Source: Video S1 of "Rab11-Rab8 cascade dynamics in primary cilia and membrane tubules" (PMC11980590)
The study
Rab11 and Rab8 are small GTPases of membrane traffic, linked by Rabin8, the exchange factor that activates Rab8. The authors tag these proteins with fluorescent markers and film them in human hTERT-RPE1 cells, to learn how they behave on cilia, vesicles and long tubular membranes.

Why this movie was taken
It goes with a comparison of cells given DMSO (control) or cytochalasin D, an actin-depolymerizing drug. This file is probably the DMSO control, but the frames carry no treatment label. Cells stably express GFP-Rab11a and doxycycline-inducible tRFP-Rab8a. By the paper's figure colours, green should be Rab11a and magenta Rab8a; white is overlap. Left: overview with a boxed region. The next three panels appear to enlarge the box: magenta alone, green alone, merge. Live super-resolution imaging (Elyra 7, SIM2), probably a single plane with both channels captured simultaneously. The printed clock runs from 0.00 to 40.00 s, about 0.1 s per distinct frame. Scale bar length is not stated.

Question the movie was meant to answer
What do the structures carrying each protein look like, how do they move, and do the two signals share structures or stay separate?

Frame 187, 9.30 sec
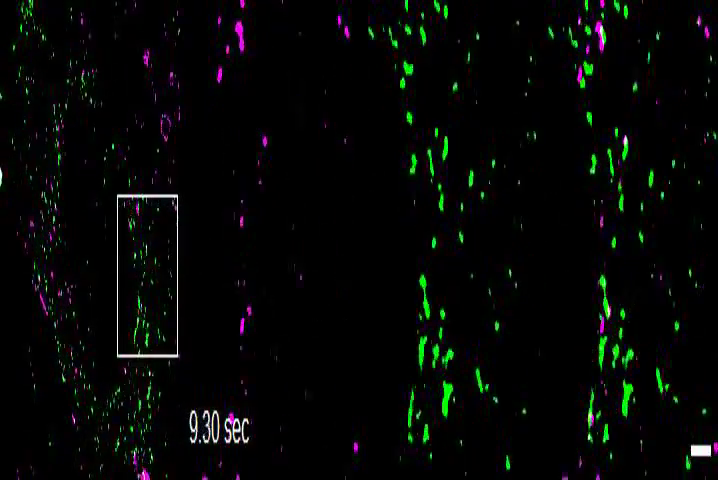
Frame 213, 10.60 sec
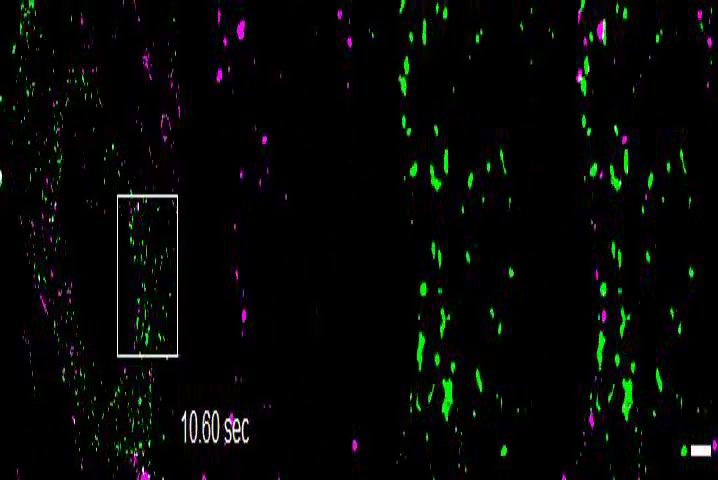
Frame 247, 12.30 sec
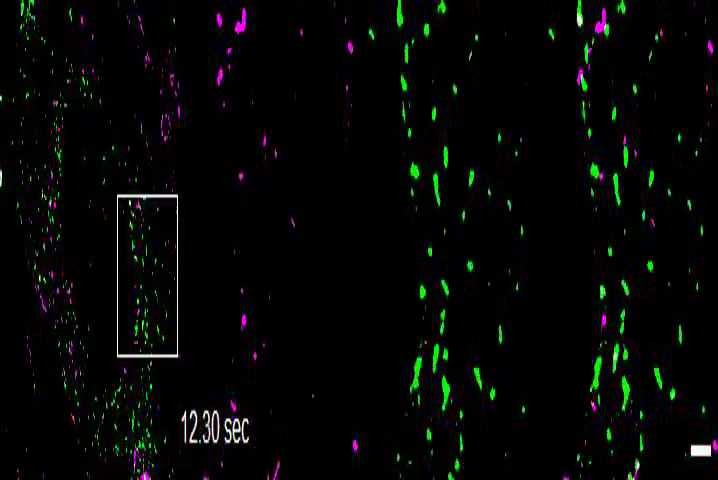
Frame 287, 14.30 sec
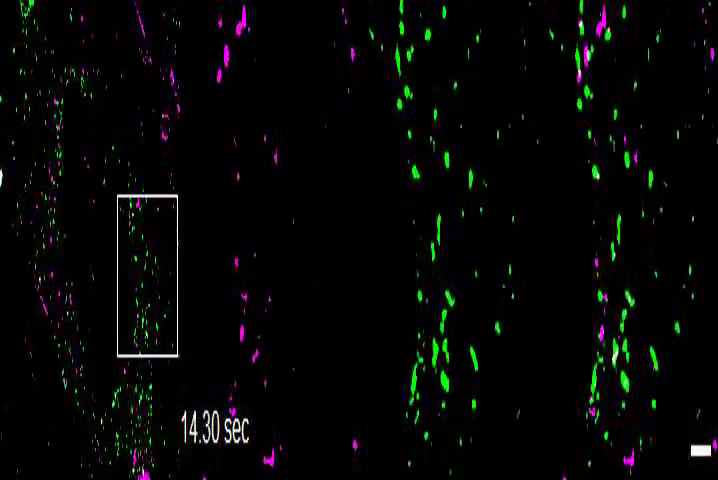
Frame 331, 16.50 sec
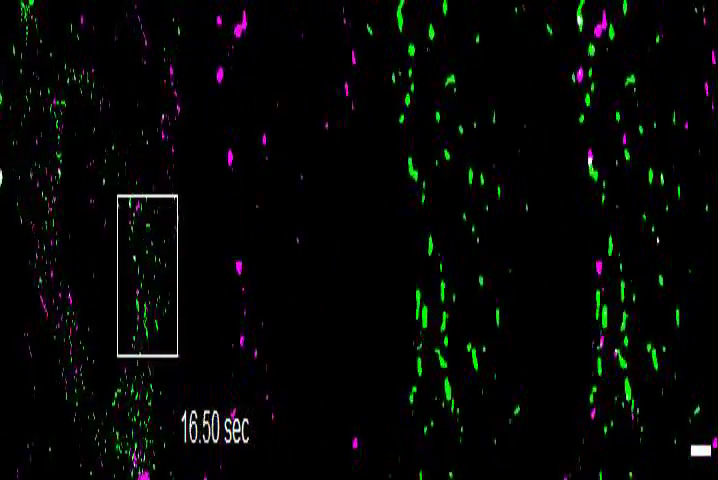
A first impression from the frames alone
Rab8a carriers favour one of two neighbouring Rab11a rows. Frames: from about 8 to 24 s two Rab11a rows run side by side. Most Rab8a spots and runs lie along the row farther from the nuclear gap, while the other row, with many of the larger bodies and tubules, carries little Rab8a. Inference: the two rows may be different tracks, for example microtubules differing in modification, age or polarity, or Rab8a motors may prefer one of them. Rab11a tubules then break without Rab8a partly because of which track they use. The notes treat the rows mostly as one path.

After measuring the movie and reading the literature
A few parked Rab8 spots mimic track preference
In one cell, one of two side-by-side rows of Rab11 membrane carries about three times more Rab8 signal, but most of the excess comes from three Rab8 spots that barely move, so a preference of moving Rab8 carriers for one track is not shown.

What could not be tested comes first: no microtubule marker was imaged, there is one cell with one pair of rows, and the only other movie has no comparable rows. A claim about microtubule age, modification, polarity or motor choice therefore has no direct test here.

The first reader saw Rab8a carriers favouring one of two neighbouring rows of Rab11a membrane. The rows exist, about 22 pixels apart. From 8 to 31 s the left row carries about three times more Rab8a signal although Rab11a is equal on both. Panels and channels are aligned. The geometry is reversed: the Rab8a-rich row is the one nearest the nucleus.

The excess is mostly residence. The three longest-lived Rab8a spots, seen for about 18, 26 and 36 s, are all on the left row (3 of 3). Two of them supply 71% of its Rab8a signal in the measured stretch. Dropping the two largest Rab8a objects from each row takes the normalised ratio from 3.3 to 0.8. Counted as objects, the rows are equal at a middle threshold, 16 and 16. Moving carriers number 8 on the left, 6 on the right and 4 between at a low threshold, and the longest single run goes up the supposedly avoided row.

Several measurements go the other way. Bright objects are 17 left and 7 right, and objects lasting at least 3 s are 6 and 1, though 5 and 9 at a lower, contaminated threshold. At the highest threshold moving tracks are 3 and 0. The bias vanishes after 31 s only above y 400; lower down the third spot stays, and over the longer stretch the ratio is still 2.0. Random lane pairs differ this much in 35% of cases in the panel but rarely elsewhere.

So slow, bright Rab8a spots do lie mainly on one row in this cell. Three main spots are too few to tell chance from a docking site (3 of 3 has a two-sided chance of 0.25), and there is no good evidence that moving carriers choose a track. The display exaggerates the contrast: the ratio rises from 2.5 to 8.2 with threshold.

The source paper's passages, Figures 3, 4, S2 and S5 and the supplement text do not treat row preference. Track selection by kinesin-1 is known from work that imaged tubulin (PMC2749942). As stated, the finding should score low.

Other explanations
1. Different microtubule tracks or motor preference (the reader's reading). Tests needed: tubulin or modification marker (not in the data, cannot be run), more cells (not available), moving-carrier flux per row (run: 8 vs 6, 3 vs 2, 3 vs 0 at three thresholds; too few to decide). Longest run is on the 'disfavoured' row. Probability 0.07.
2. A local docking or retention zone on the nuclear side. For: 3 of 3 longest spots and 6 of 7 row objects lasting 3 s or more (threshold 90, y<400) are left; bias persists below y 400. Against: one cell, three main spots, two of which leave; 5 vs 9 at threshold 70; no site marker. Probability 0.18.
3. Channel or panel offset: excluded.
4. Display thresholding: amplifies (2.5 to 8.2 with threshold) but the ratio is about 2.2 with none. Probability as sole cause 0.04.
5. Uneven Rab11 normalisation: inflates 0-8 s (Rab11 L/R 0.44), but raw Rab8 is 3.2x left then. Contributor only.

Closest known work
Nearest opened: PMC2749942 (passages): kinesin-1 moves preferentially on acetylated/detyrosinated microtubules in COS cells, while KIF17 and KIF1A do not select. Same: the idea that carriers choose among neighbouring tracks. Different: tubulin was imaged, hundreds of events, no Rab8/Rab11. PMC11980590 (source; passages and figures): same cells and proteins, mostly separate vesicles in DMSO, no row analysis. PMC7199855 (passages): WDR44 tubules related to Rab8/10/11 depend on microtubules and are induced by cytochalasin D; no track preference. Abstract only: PMC8732269, PMC9081326. What is left as new: only that three slow Rab8a spots lay on one Rab11a row in one cell, which is not enough for a finding.

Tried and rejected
Following the y~410 spot inside the first band jumped onto the y~320 spot; that masking was discarded and redone in checks. My first statement that the bias vanishes by the end held only for y 255-400; a check corrected it. The kymograph-component rule for moving runs (net >40 px) gave 0 on both rows although a right-row run is plainly visible, so its zero counts mean nothing. Components at threshold 50 merge with Rab11a bleed into the merge magenta and were not used; threshold 70 counts are also contaminated. The clock hides part of the magenta panel, so the merge panel was used. Random lane pairs overlap, so those fractions are descriptive, not p values. Fast tracks fragment, so counts are rough.

